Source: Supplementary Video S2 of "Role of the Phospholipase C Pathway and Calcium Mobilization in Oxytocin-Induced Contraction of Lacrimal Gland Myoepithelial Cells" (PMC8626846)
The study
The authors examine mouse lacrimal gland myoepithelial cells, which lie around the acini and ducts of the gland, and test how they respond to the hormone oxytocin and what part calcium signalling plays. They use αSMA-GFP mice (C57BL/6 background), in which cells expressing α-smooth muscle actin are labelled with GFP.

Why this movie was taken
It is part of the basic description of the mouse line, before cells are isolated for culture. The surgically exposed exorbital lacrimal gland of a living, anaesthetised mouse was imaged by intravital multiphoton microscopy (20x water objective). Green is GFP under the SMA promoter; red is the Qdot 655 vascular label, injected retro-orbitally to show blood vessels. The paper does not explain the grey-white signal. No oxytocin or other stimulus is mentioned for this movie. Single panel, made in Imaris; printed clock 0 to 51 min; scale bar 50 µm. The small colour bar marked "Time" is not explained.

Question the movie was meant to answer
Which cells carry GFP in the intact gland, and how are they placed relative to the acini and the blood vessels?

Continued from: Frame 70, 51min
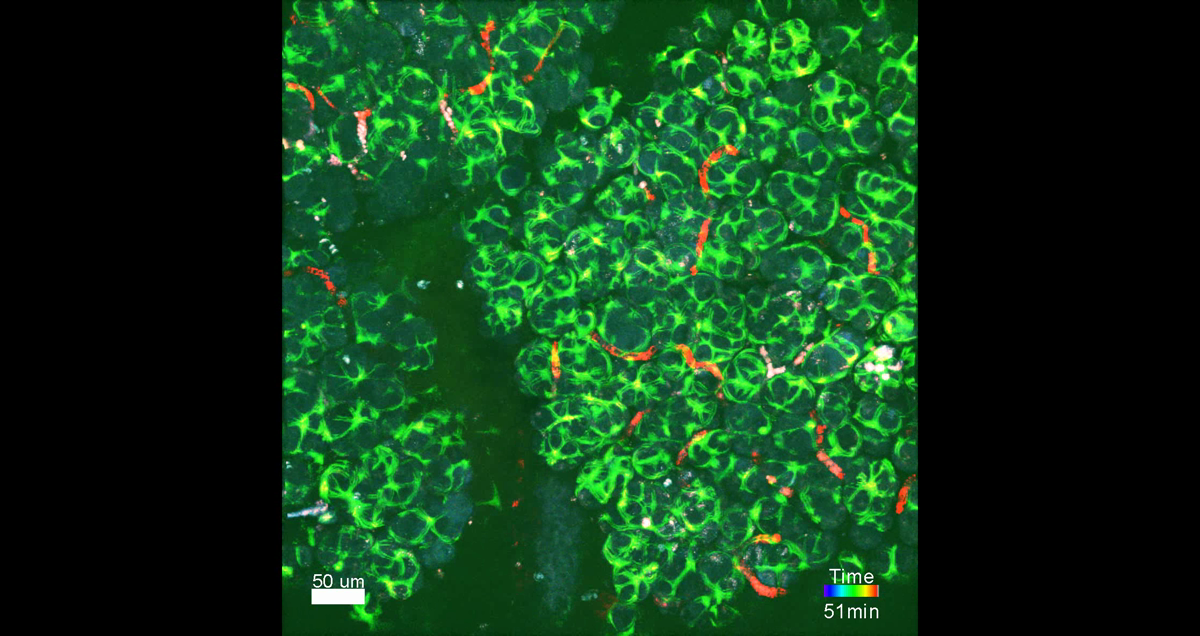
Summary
The lacrimal gland makes tear fluid in acini, and stellate SMA-GFP-positive myoepithelial cells wrap them in open baskets. Actin in these cells is thought to brace or squeeze the acini, while capillaries outside the baskets supply the secretory cells. From 0 to 51 min, with no stimulus mentioned, the baskets kept their layout and no acinus visibly shrank. Net area change across the central lobule was within about 1%, against the roughly 20% loss of acinus area reported with oxytocin (PMC6028591). The lobules moved by roughly 18 to 20 µm, mostly before 30 min, and the left one slipped about 11 µm along the central one, which fits drift rather than contraction. Qdot-filled capillaries appeared in changing pieces: one threading between upper central acini joined up around 23 to 30 min and lost its middle by 43 min. The arms of the cell on the large central acinus faded by 35 to 37 min, returned by 43 min and thinned again by 51 min without deforming it. A changing optical section through stable tissue best explains both. One interlobular vessel differs: from about 8 min Qdot-bright columns crept along it at up to about 10 µm per minute, suggesting nearly stalled flow. Brief twitches between frames cannot be excluded.

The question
The movie answers this partly. Most GFP-positive cells have the shape and position of myoepithelial cells: stellate bodies with branching arms around largely GFP-negative acinar cells, clear at 0 and 10 min and unchanged in layout at 51 min. Capillaries run between acini, outside the baskets, and are mostly GFP-negative, best seen at 30 and 43 min where one arches around a stellate-celled basket. Identity rests on shape alone, without a second marker. Two cells that look spindly beside the left lobule after 23 min were star-shaped at 0 min, so they are probably myoepithelial too. The fuzzy patch is the bend of a tube with a meshed GFP-positive wall, either a vessel with smooth muscle or a wrapped duct. Placement around ducts is therefore unresolved, and GFP–Qdot overlaps do not establish contact.

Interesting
First, the wide tube between lobules, about 40 µm across, has a cobbled, epithelium-like texture and is probably a duct. It stays GFP-poor from 0 to 51 min apart from a faint GFP rim at its tapered end, although myoepithelial cells are described around ducts (PMC6028591). Larger ducts may carry few of them, or the section may mostly miss the wall. My confidence is low; calponin with the duct marker WFDC2 in full depth stacks would test it, since keratin 14 marks both large ducts and myoepithelial cells (PMC10216974).

Second, granular grey-white structures, including a branched one in the central lobule and some along capillaries in the upper left lobule, keep their place and shape throughout. They could be autofluorescent or Qdot-loaded macrophages, or stationary vessel contents. I am confident they persist but not what they are. Imaging before Qdot injection, spectral separation and F4/80 staining would help.

Third, the thin vessel beside the probable duct goes from continuous at 0 min to pieces at 43 min and specks at 51 min, while many lobule capillaries stay filled. Its bright columns and gaps travel one way past fixed marks, thousands of times slower than red cells in mouse brain capillaries (PMC7758475). Failing local flow, perhaps from exposure or pressure on the gland, is likeliest, with depth drift adding to the loss; I am fairly confident of the creep, less of its cause. Drift-corrected stacks with fast line scans of blood cells would separate them.

